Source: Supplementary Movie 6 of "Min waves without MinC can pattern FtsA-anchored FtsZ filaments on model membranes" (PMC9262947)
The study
The authors combine cell-free protein synthesis (PURE system) with model membranes, either flat supported bilayers or water-in-oil droplets, to test how the E. coli Min proteins and the division protein FtsZ, anchored to the membrane by FtsA, affect each other, and whether MinC is needed.

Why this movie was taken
It is part of the closed-compartment tests. There are no living cells. FtsA, MinD and MinE were made beforehand from one DNA template, then enclosed in lipid-coated droplets with ATP, GTP and purified FtsZ-A647 (3 µM, magenta). Green is eGFP-MinC (0.5 µM) in the condition with MinC (MinDEC), or eGFP-MinD (100 nM, reporting Min) in the condition without MinC (MinDE). The two conditions play one after the other; a title card names the first, MinDEC. Two droplets are shown per condition; the last frame has them side by side. Confocal imaging at 37 °C. Scale bars 10 µm; the frame interval is not stated.

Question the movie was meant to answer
Where are the Min and FtsZ signals in each droplet, how do they change over time relative to each other, and does this differ with and without MinC?

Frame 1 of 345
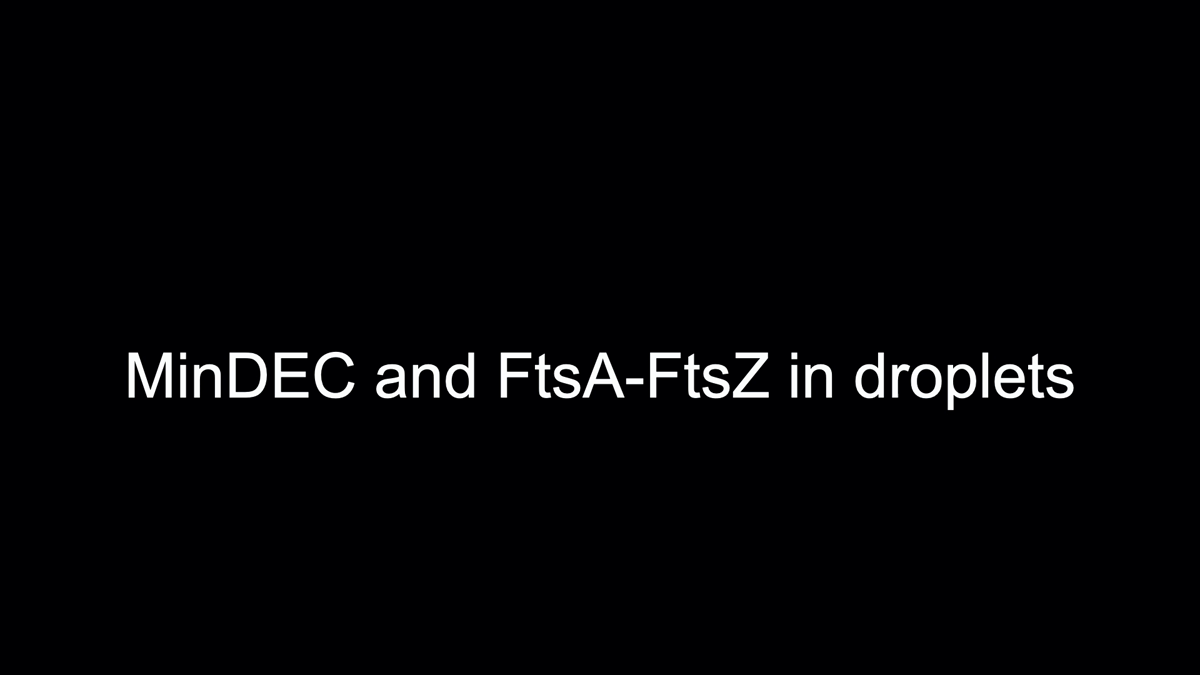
The system is a stripped-down version of the E. coli division-site machinery, enclosed in cell-sized lipid-coated droplets rather than in living cells. MinD binds ATP, dimerises and inserts into the membrane through its amphipathic helix. It then recruits more MinD, along with MinE, which triggers ATP hydrolysis and releases MinD back into the lumen. Known from cells and reconstitutions, this cycle of attachment, release and nucleotide exchange produces travelling waves or pole-to-pole oscillations. MinC has no part in driving the cycle; it rides on membrane-bound MinD and antagonises FtsZ polymers. FtsZ assembles with GTP into treadmilling filaments, which FtsA tethers to the lipid through its own amphipathic helix.

The experiment asks whether Min dynamics can reposition FtsA-anchored FtsZ inside a closed compartment, and whether that needs MinC's specific inhibition. If FtsZ still avoids Min without MinC, MinDE must act by another route, perhaps competition for membrane or non-specific transport of FtsA-FtsZ.

The movie has not yet shown the proteins: this frame is only the title card for the MinDEC condition, in which eGFP-MinC will report where membrane-bound MinD recruits it and FtsZ-A647 will report the filaments. Localisation and oscillation state are therefore still unknown.

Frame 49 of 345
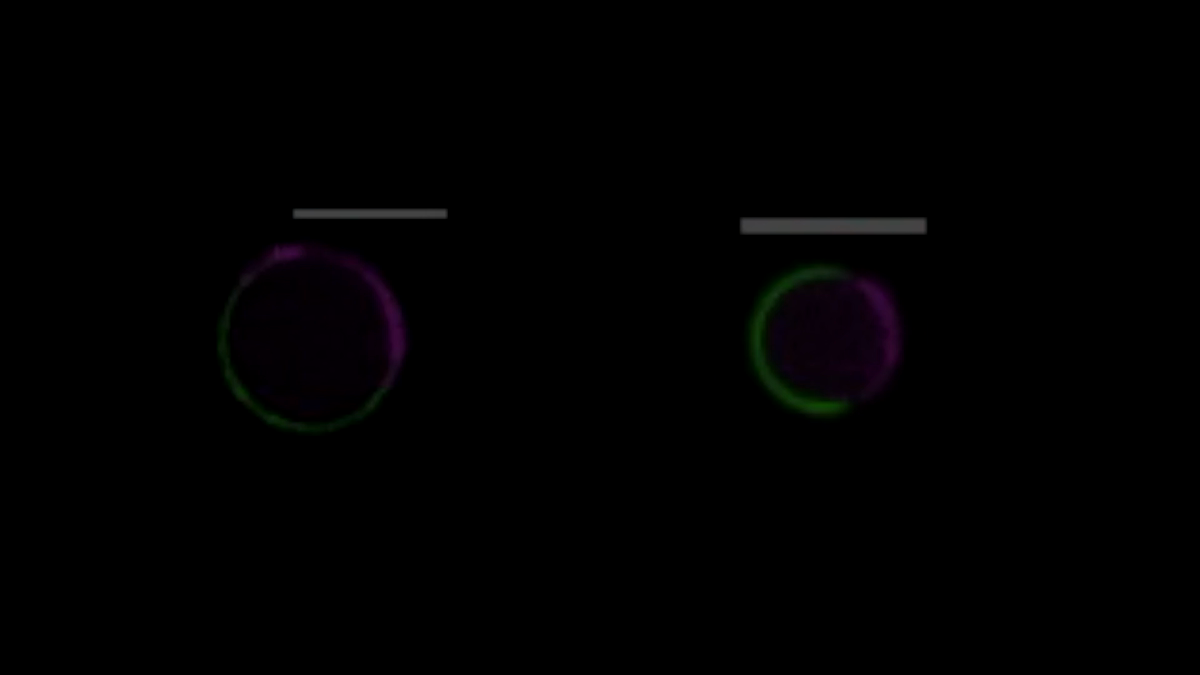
In both MinDEC droplets, the membrane is split into a Min domain and an FtsZ domain that largely exclude each other. eGFP-MinC, and so presumably the membrane-bound MinD that recruits it, covers one side, while FtsZ-A647 filaments hold the opposite arc. These compartments are roughly 12 and 8 µm across. The smaller one is cleanly polarised: MinC covers more than half the rim and is densest near one boundary, with FtsZ confined to the remaining cap. In the larger one, FtsZ is patchy, and the signals meet with slight overlap at one border.

Both proteins sit mostly at the lipid interface, so their anchors, MinD and FtsA, are evidently working. MinC probably shortens or detaches filaments where MinD is dense, though MinD competing with FtsA for membrane would give the same picture. The denser MinC stretch could be the edge of a travelling wave or just a fixed local feature of this droplet; one time point cannot distinguish these, nor waves, oscillation or static polarity.

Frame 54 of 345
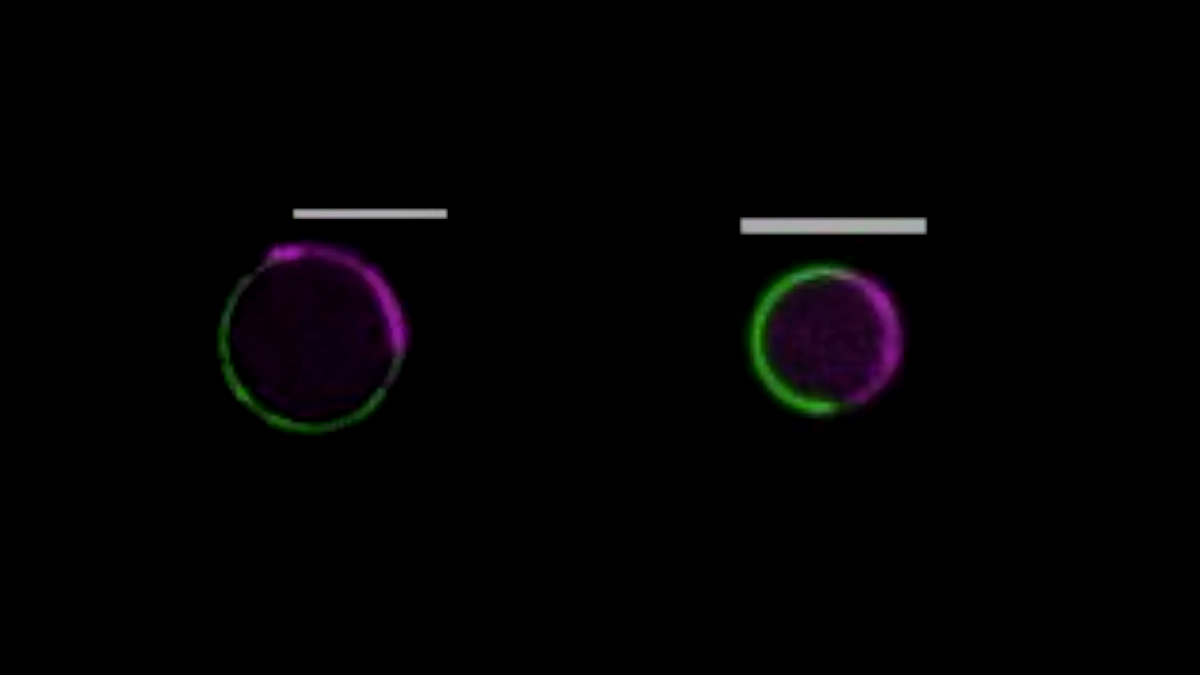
Both droplets keep their separate Min and FtsZ domains, with neither protein pair overrunning the other. The stronger signals do not mean more membrane recruitment, because the movie is fading in and the scale bars brighten too.

Only the borders seem to shift. In the larger droplet, MinC gains a short stretch of the lower right rim, where FtsZ-A647 now ends more abruptly. In the smaller one, MinC spreads slightly into the upper edge of the FtsZ cap, where the signals overlap, while FtsZ fills in the rim beside MinC's lower end. That pairing suggests a slow rotation, with MinD and MinC binding at a leading edge and FtsA-FtsZ reoccupying membrane that Min vacates behind. The overlap would then be where filaments have not yet been removed. The shifts are small, so this is tentative, but no pole-to-pole switch occurred. The faint FtsZ signal in the lumen suggests that some remains unbound and available to rebind.

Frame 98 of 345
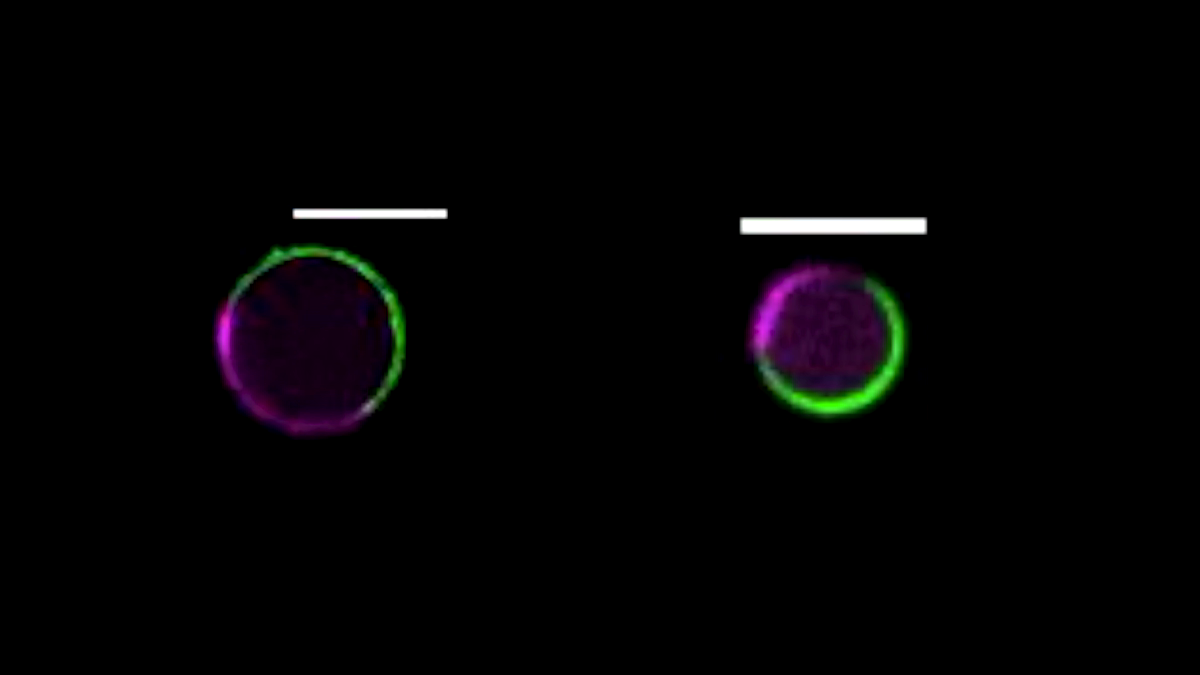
MinDE is now clearly cycling, and FtsZ follows in antiphase, but the two droplets use different modes. In the smaller one, Min runs as a travelling wave: the MinC front invades one end of the FtsZ cap, its rear clears, and FtsZ refills that membrane, so the FtsZ cap travels clockwise through more than half a turn. The overlap stays at the invading front, supporting my idea that filaments there have not yet been removed. MinC is densest at the bottom whenever Min occupies it, so that dense stretch is a fixed local feature and not the wave's edge.

In the larger droplet, the rotation I suggested looks wrong; this is closer to a side-to-side switch. MinC spreads up the right rim and FtsZ shrinks to an upper patch, then nearly vanishes as MinC surrounds the rim. MinC next leaves the lower left, probably through MinE-stimulated MinD release, and FtsZ reappears on the left and extends along the bottom.

FtsZ's near disappearance there suggests detachment or disassembly and rebinding from the lumen, not only sliding. Whether MinC is required remains untested.

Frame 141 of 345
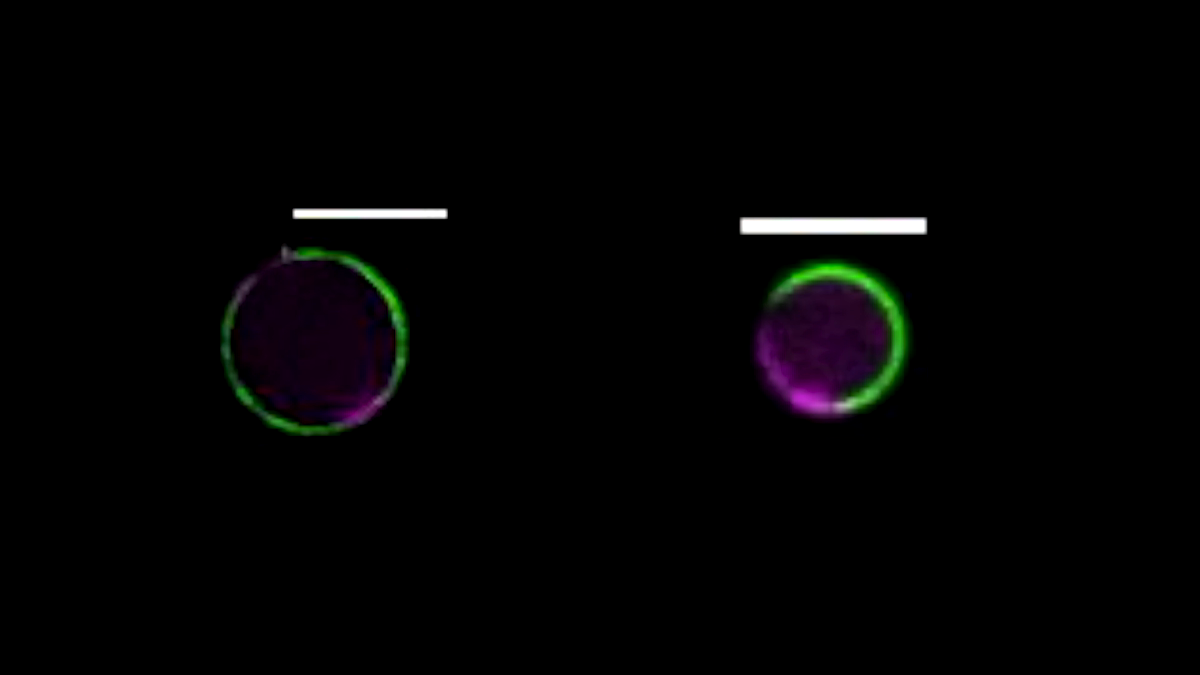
MinDE keeps cycling in both droplets, with FtsZ yielding wherever Min arrives. In the smaller droplet, the travelling wave carries the FtsZ cap about three-quarters of a turn further clockwise at a fairly steady pace. FtsZ-A647 is densest just ahead of the invading MinC front and faint on the membrane Min has just left. FtsA-FtsZ therefore appears to rebuild gradually from the lumen, then is removed more abruptly, with brief overlap at the front.

In the larger droplet, FtsZ first strengthens along the left and bottom. MinC then appears within that arc, at the lower left, splitting it into two patches that shrink as MinC spreads until nearly the whole rim carries MinC. Min seems to start a new domain there instead of only advancing from its edges, consistent with a standing-type oscillation, though a wave crossing above or below the optical section would look similar. FtsZ's second near-loss supports detachment or disassembly, but does not show whether MinC causes it.

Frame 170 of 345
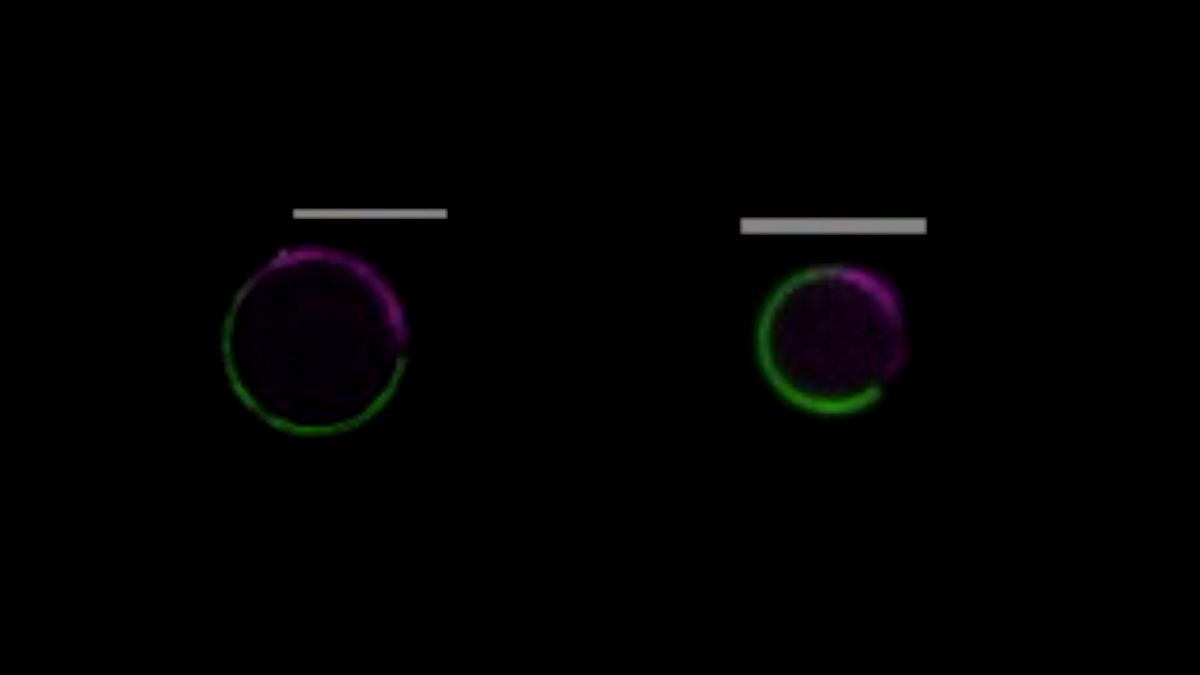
MinDE completes another alternation in the larger droplet, and FtsZ returns on the side opposite its previous left-and-bottom arc. The remaining lower-right filaments fade while FtsZ-A647 builds at the upper left. MinC then clears the top and upper right, leaving membrane briefly poor in both signals before FtsZ fills it. This order suggests that MinE-stimulated MinD release, taking MinC with it, opens the membrane first and FtsA-FtsZ rebinds with a delay. The return to opposite sides strengthens the oscillation reading, though out-of-plane waves remain possible.

The smaller droplet keeps its travelling wave: the FtsZ cap moves clockwise by just over half a turn. MinC invades the cap's dense end with slight overlap, and the dim gap behind MinC's receding rear again shows delayed refilling. The two modes therefore persist, possibly reflecting differences in size or protein content.

The final dimming is a fade-out, not protein loss. MinC's necessity still awaits the MinDE droplets.

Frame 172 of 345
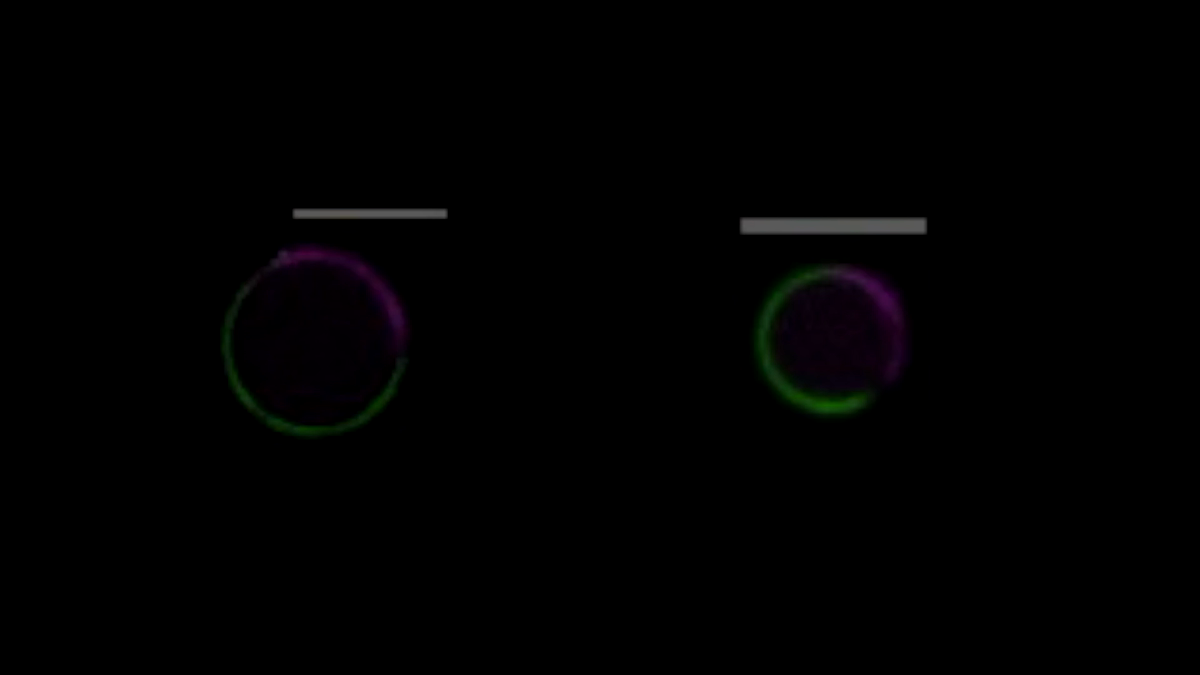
The travelling Min wave in the smaller droplet takes one more short clockwise step, and FtsZ moves with it. At the top, the zone of MinC and FtsZ overlap pushes a little further into the dense end of the FtsZ cap, whose densest part now lies further clockwise. At the lower right, MinC's rear draws back, and the previously faint FtsZ-A647 on the right rim becomes more continuous even though the whole picture is fading. That relative gain fits FtsA-FtsZ rebinding to membrane that MinD has just released, though a small gap beside MinC's rear remains, as expected if FtsZ refills with a delay.

The larger droplet does not visibly change: FtsZ keeps the top and upper right and MinC the rest, so this interval is too short to show the next switch. The remaining dimming, shared by the scale bars, is the fade-out. This sequence therefore ends with antiphase cycling intact, but cannot separate MinC's inhibition from effects of MinDE alone.

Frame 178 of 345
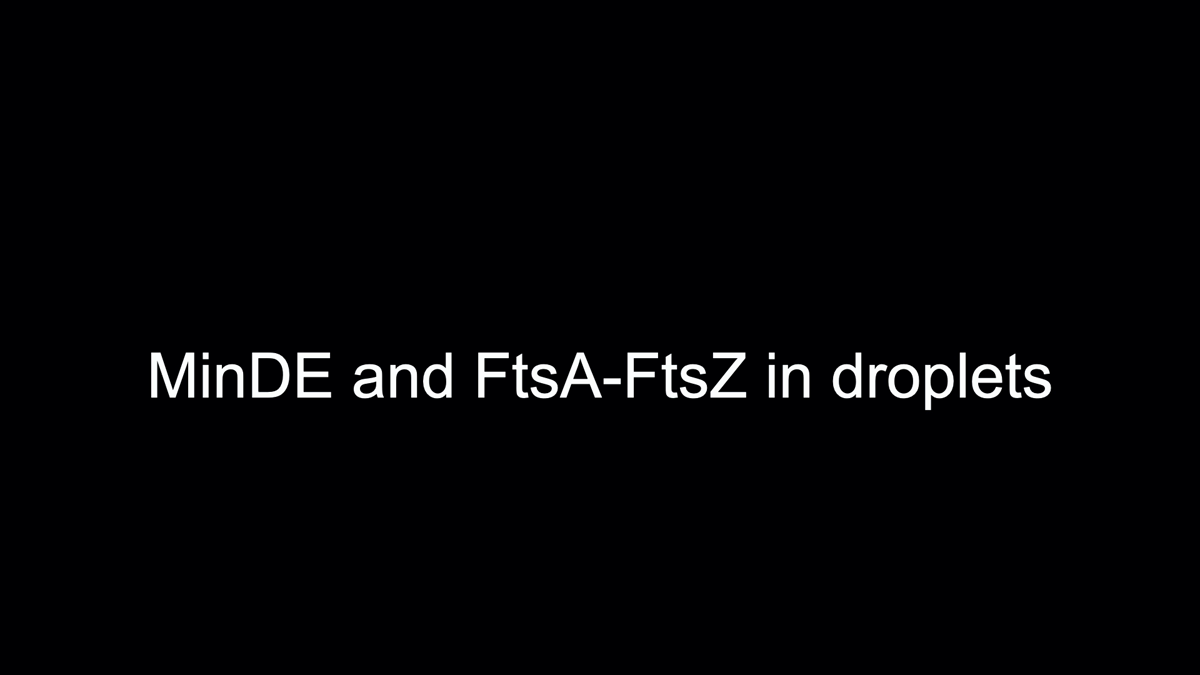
The experiment now removes MinC, leaving MinDE to act on FtsA-anchored FtsZ without the dedicated FtsZ inhibitor. This frame is only the title card for that condition, so no protein behaviour is visible and nothing seen in the MinDEC droplets is yet confirmed or weakened.

MinDE should still be able to cycle, because MinC takes no part in MinD binding or MinE-stimulated release. The open question is FtsZ's response. If FtsZ-A647 still retreats where Min arrives, MinDE alone is sufficient, perhaps by crowding FtsA off the membrane or pushing FtsA-FtsZ along. If FtsZ stays put or overlaps Min broadly, the clearing seen earlier probably needed MinC to break up filaments.

The Min reporter also changes: eGFP-MinD marks MinD itself, whereas eGFP-MinC showed it indirectly. Position and timing can therefore be compared between conditions more safely than brightness.

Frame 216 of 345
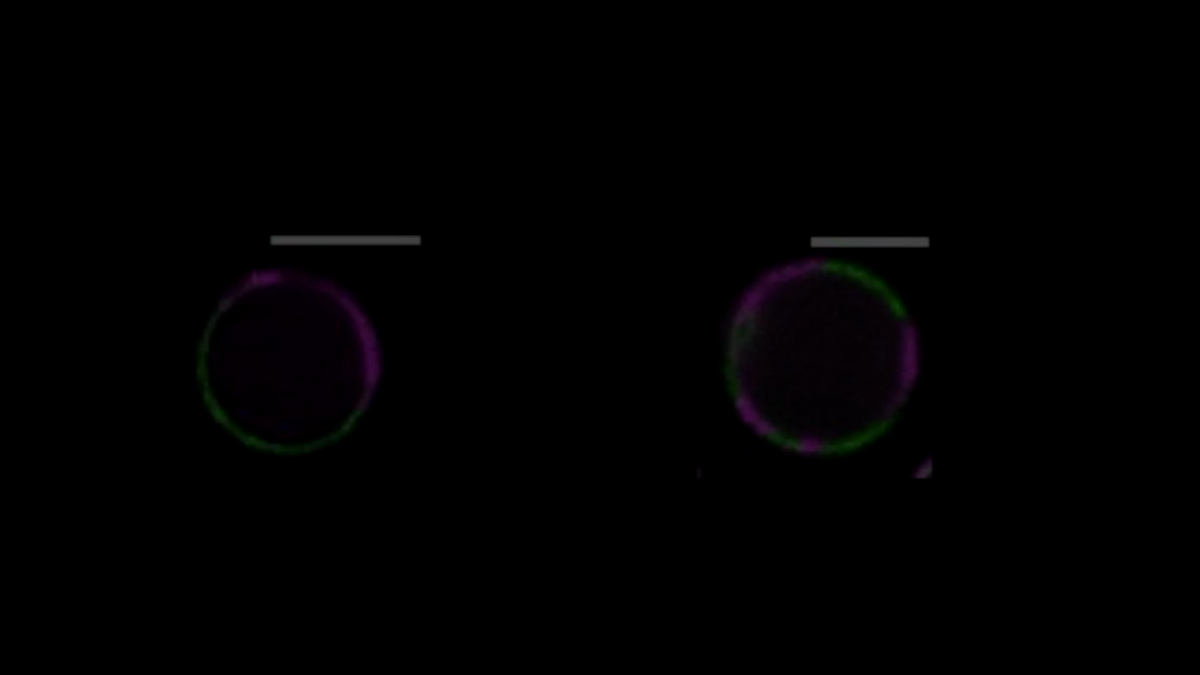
Without MinC, MinDE and FtsA-anchored FtsZ still divide the membrane between them, but only one of the two droplets can be trusted to show it. The droplet about 12 µm across repeats the larger droplet shown under MinDEC: it has the same size, the same small protrusion on the upper-left membrane, the same FtsZ-A647 patches and the same Min arc as at the start of that sequence. It is evidently the same recording under two labels. Its Min reporter, and whether MinC is present, are therefore uncertain, and it cannot count as an independent test.

The other droplet, about 16 µm across, has no such twin. It carries several alternating domains: MinD at the upper right, lower right and more weakly on the left, with FtsZ largely between them. Its longer perimeter may fit more than one Min wavelength, or the optical section may cut a curved wave repeatedly.

This droplet suggests that MinDE alone can keep FtsA-FtsZ out of its domains, perhaps by competing for membrane, though MinC could still sharpen the effect. One fading-in time point cannot show cycling or which protein moves first.

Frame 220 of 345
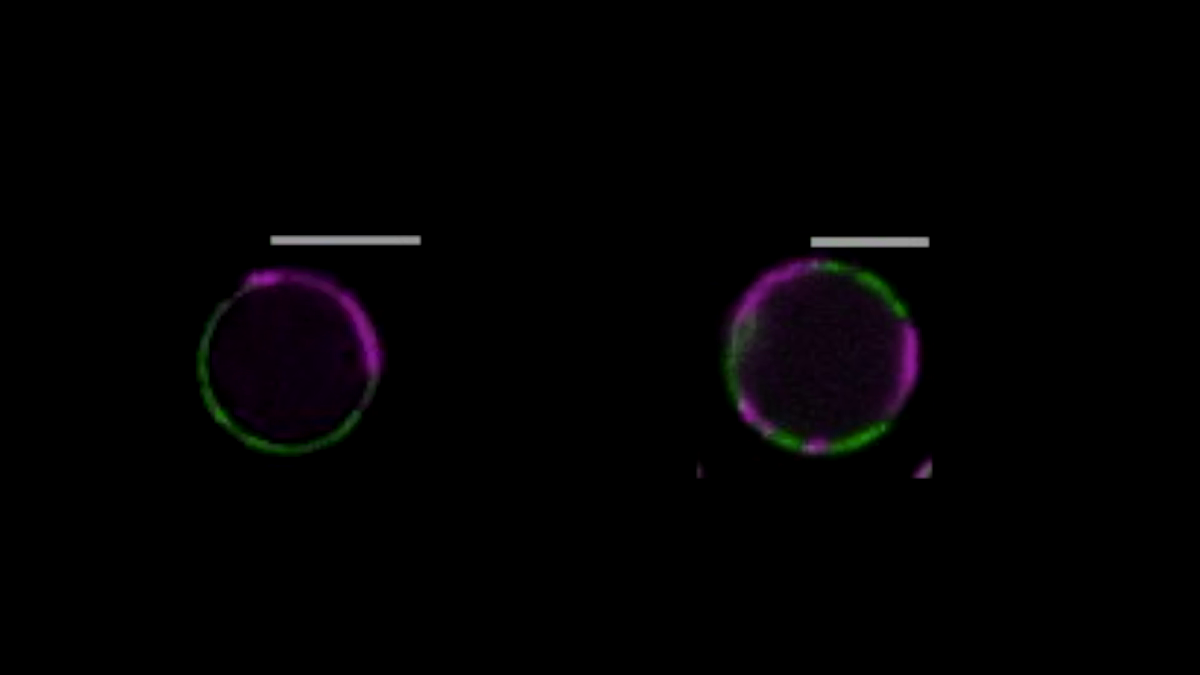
MinDE begins to redistribute in the larger droplet without MinC, although every alternating domain persists. eGFP-MinD overlaps the end of the FtsZ-A647 arc at the top and thins within its own upper-right domain, while it becomes more prominent between the two lower FtsZ patches. Loss in one domain and gain in another would fit MinE-stimulated release and fresh MinD binding, but the shifts are small. The overlap at the top could mean MinD invading FtsZ or FtsZ entering a failing MinD domain; this short interval cannot tell.

The roughly 12 µm droplet repeats the opening moments of the larger MinDEC droplet, with the same retreat of FtsZ from the lower right rim, so it adds nothing about a system lacking MinC.

The overall brightening is the fade-in, so only relative changes count.

